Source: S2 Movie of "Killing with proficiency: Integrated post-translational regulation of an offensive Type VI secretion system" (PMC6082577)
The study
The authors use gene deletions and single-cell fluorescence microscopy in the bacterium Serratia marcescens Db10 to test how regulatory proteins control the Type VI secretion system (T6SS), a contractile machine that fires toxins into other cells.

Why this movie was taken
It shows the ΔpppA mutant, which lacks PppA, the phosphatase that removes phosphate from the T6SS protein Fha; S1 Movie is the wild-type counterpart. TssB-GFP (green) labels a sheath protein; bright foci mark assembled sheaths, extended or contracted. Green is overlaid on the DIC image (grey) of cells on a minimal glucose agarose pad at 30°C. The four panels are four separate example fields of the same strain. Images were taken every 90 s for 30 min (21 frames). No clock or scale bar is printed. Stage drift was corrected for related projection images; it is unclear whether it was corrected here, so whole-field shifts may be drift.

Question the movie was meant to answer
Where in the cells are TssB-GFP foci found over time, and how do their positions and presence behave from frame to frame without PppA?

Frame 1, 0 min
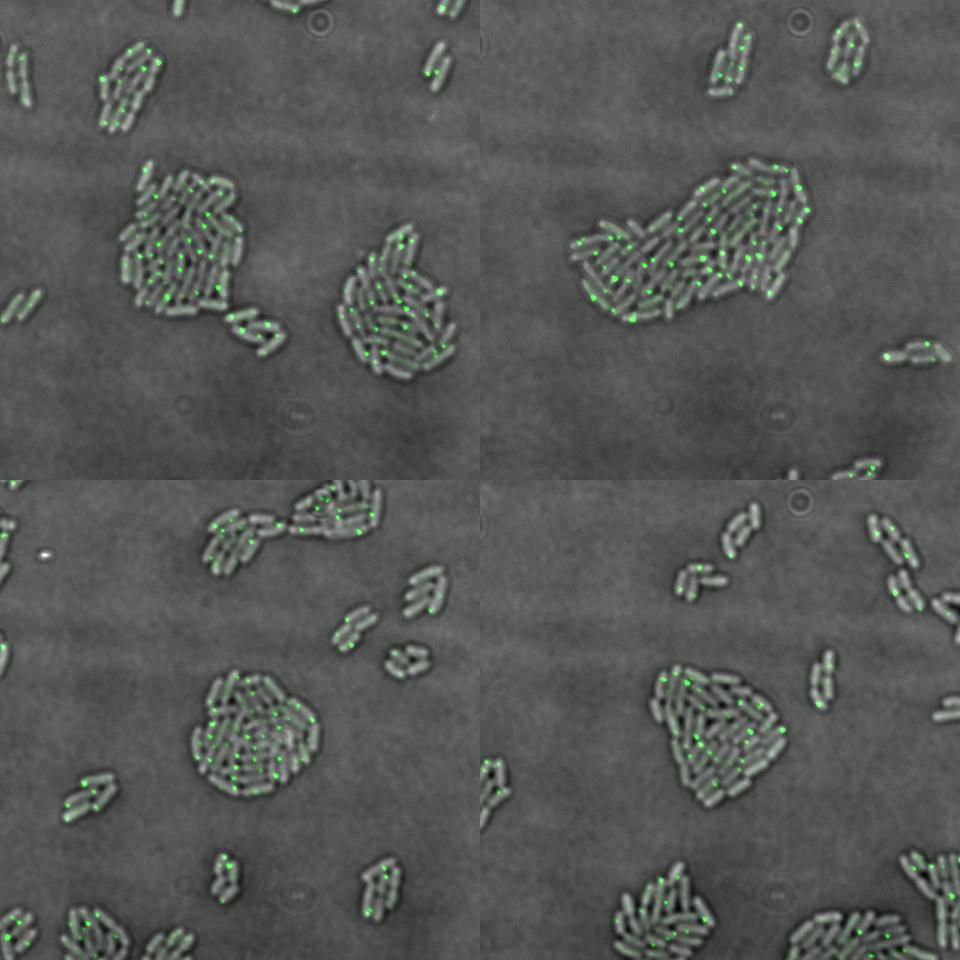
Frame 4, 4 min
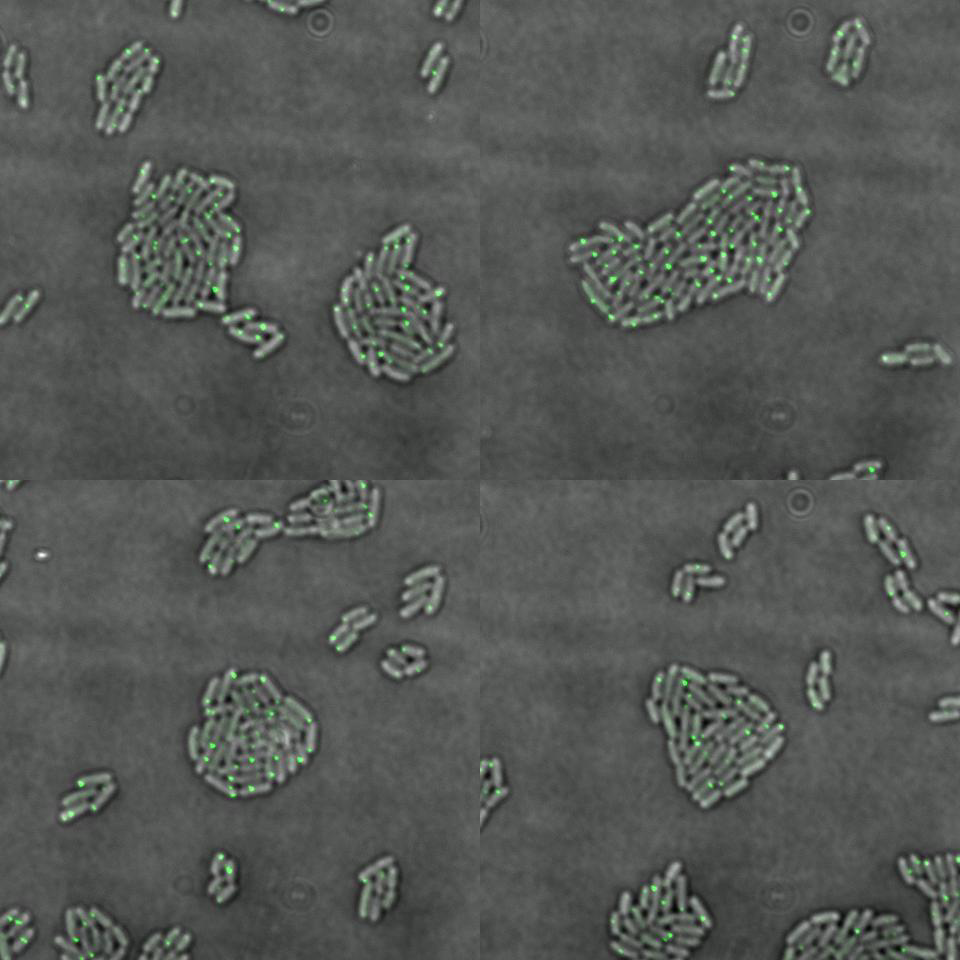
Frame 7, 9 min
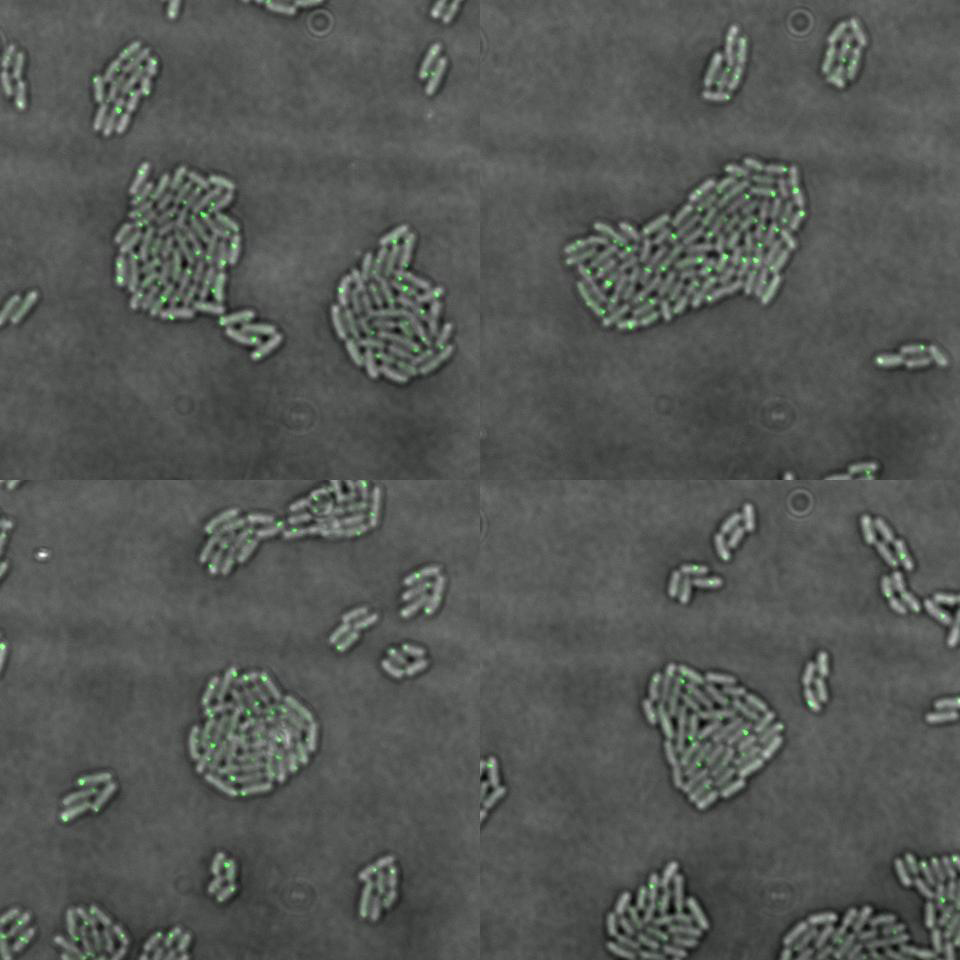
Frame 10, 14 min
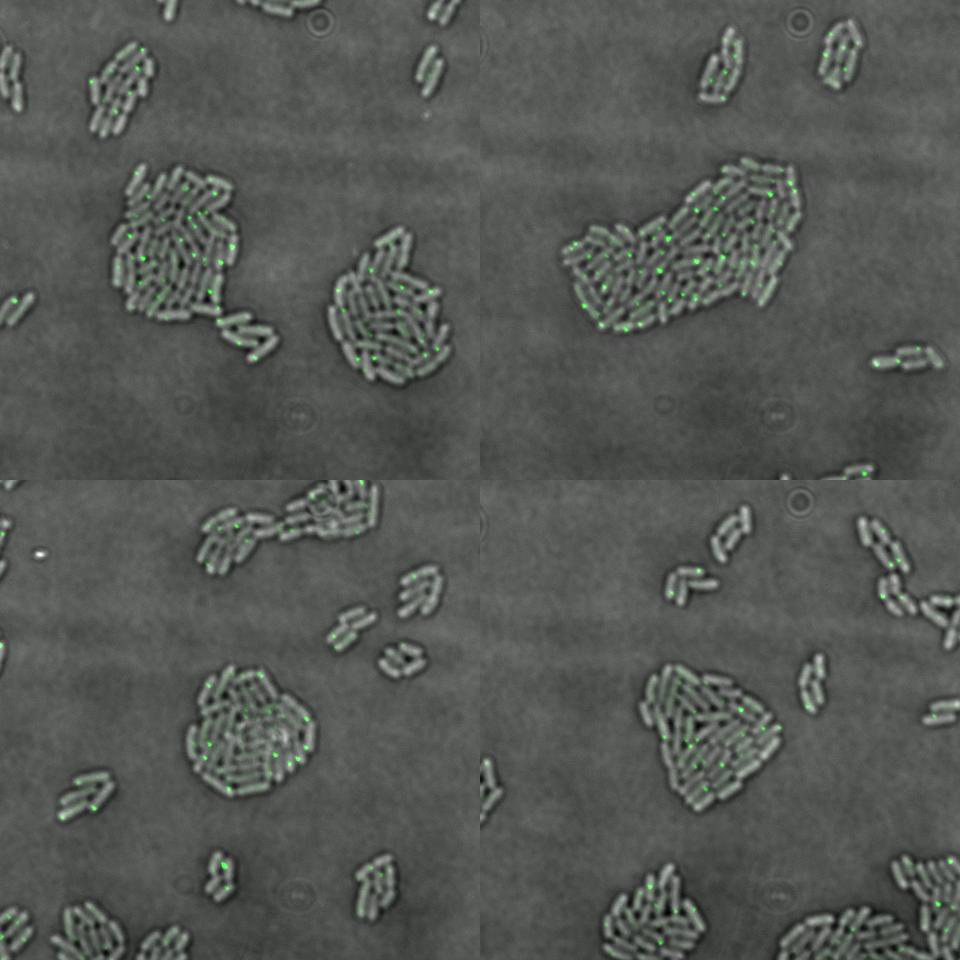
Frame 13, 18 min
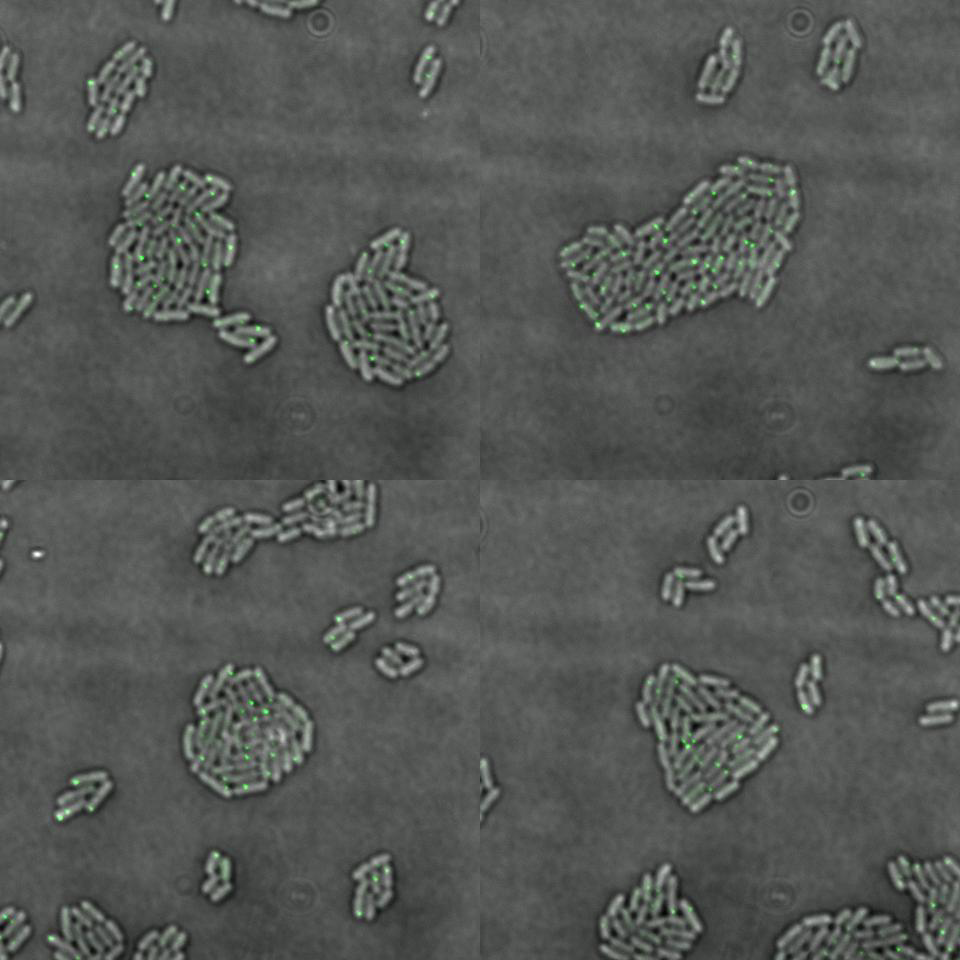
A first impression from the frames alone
ΔpppA cells empty and refill the same sheath sites, so a site appears to outlast the sheath. Seen: the chain's outer-pole TssB-GFP focus is lost at 6 min, back by 8 min, absent at 16-18 min, back at 20 min and gone at 21 min. The notch cell and the round colony's flank lose a focus at 28 min and regain one at nearly the same spot by 30 min. About half of newly lit foci appear where one was two or three frames earlier, against about a fifth in the wild-type movie. Established: TssB marks the sheath, not the membrane complex or baseplate. Inference: without PppA an envelope complex survives sheath disassembly and nucleates another, so PppA would normally release or inactivate spent sites. Later papers describe fixed orientation with repeated firing in this mutant, so the visible dark intervals between occupancies are the less explained part. Tilting or defocus could mimic some gaps.

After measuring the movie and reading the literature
Without PppA, secretion machines reappear at spent sites
In bacteria lacking the phosphatase PppA, the spring of the toxin-firing machine often disappears from view and reappears at the same spot, more often than in normal cells, which the authors of this movie already reported.

What marks a spent site cannot be seen here: TssB reports the sheath, and no membrane-complex, baseplate or Fha signal was imaged. My own population test for sheath subunits returning to the cytoplasm also failed as a specific test, because a similar small rise appears outside cells and is missing in wild type under strict masks.

The pattern itself is real. In the chain, the outer-pole focus is dark at 6 min, lit at 7.5 min, dark at 16.5-18 min, lit at 19.5 min, then lost. The notch cell and the round colony's flank behave as described, and a non-polar site in the arrow group cycles repeatedly.

With sites followed through drift and growth, 362 of 953 new foci in ΔpppA (257 of 581 at a stricter threshold) lie where one stood two or three frames before. Wild type gives 113 of 704 and 73 of 454, and displaced positions 3-8%. All four mutant fields exceed all four wild-type fields. This is a tendency: after a strictly dark frame, only 16-20% of sites relight in the next frame.

Whole-cell defocus is not the main cause. The DIC image 8-16 px from the site stays sharp in gaps, and losses are unsynchronised. A sheath moving in Z within its cell remains possible. In one isolated cell, GFP far from the pole doubles as the pole focus fades while the outside stays flat, as expected of real disassembly, but that is one cell and one gap.

The finding is already in the source paper. Its authors inspected ΔpppA foci frame by frame, reported that almost all diminish or vanish for at least one frame, and concluded that disassembled sheath is promptly reassembled at the same site (Fig 2C and S4 Fig). They suggested that PppA promotes disassembly of the basal machinery and drew it in Fig 8. In Pseudomonas aeruginosa ΔpppA, baseplate TssK was later seen to stay at one site while sheaths reassemble there. The inference that the base outlasts the sheath is therefore published, though not tested in Serratia in the papers I opened.

What remains is numerical. Return probability falls with dark time, from 0.165 to about 0.04 after three or four dark frames. The fall is clear for sites lit in one frame, but small counts leave it unsettled for longer-lived sites. Two-colour imaging of TssL or TssK with TssB in Serratia ΔpppA would decide.

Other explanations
1. A sheath that persists but tilts, moves in Z within the cell, or flickers around threshold. For: a single Z-section was used for the projections and movies derive from the same composites; some dips are partial; the population cytosol test is not specific. Against: strict dark threshold, sharp DIC at 8-16 px, unsynchronised losses, many gaps of two or more frames. About 12% as main cause.

2. Fixed preferred places such as poles. For: several examples are polar; wild type also exceeds the null. Against: a non-polar site cycles and wild type should share poles but returns less. Not separated by segmentation. About 10%.

3. Chance from more foci in ΔpppA. Against: displaced nulls 3-8%. Under 3%.

4. The base leaves each time and a new one is recruited to lingering phospho-Fha. Not distinguishable here; P. aeruginosa data favour retention. About 20%.

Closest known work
Nearest apart from the source: PMC6657622 (opened). P. aeruginosa, 10 s imaging: in ΔpppA, TssK baseplate foci stay permanently at one site and TssB sheaths reassemble repeatedly there; several rounds at one site also occur in wild type. Same: mutant, sheath behaviour, base-survives inference. Differs: species, direct baseplate marker (TssK and TssB imaged separately in the mutant).

PMC6082577 (source, opened): same movie, gaps and conclusion.

PMC10618060 (opened by keyword): says that without PppA orientation stays fixed with repeated firing; models relocation.

PMC7614798 (opened by keyword): only mentions pppA as a gene.

PMC4604203, PMC5995506 (search hits, not opened): background.

Left as new: only numbers, namely return rates against wild type and displaced positions.

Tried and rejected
Population cytosolic GFP rise as proof of disassembly: withdrawn, because a similar rise appears outside cells and it vanishes in wild type under strict masks (a check against). Whole-cell defocus: an apparent sharpness loss near the site disappears at 8-16 px. Shared out-of-focus frames: rejected. Chance overlap: rejected with displaced positions. Fixed thresholds for gap length: supplemented by bleach-scaled ones. Late wild-type frames: discarded for bleaching. Fading memory in longer-lived sites: not secured. Pole versus flank: not measured, cells were not segmented. First crops missed the chain and arrow and were retaken.

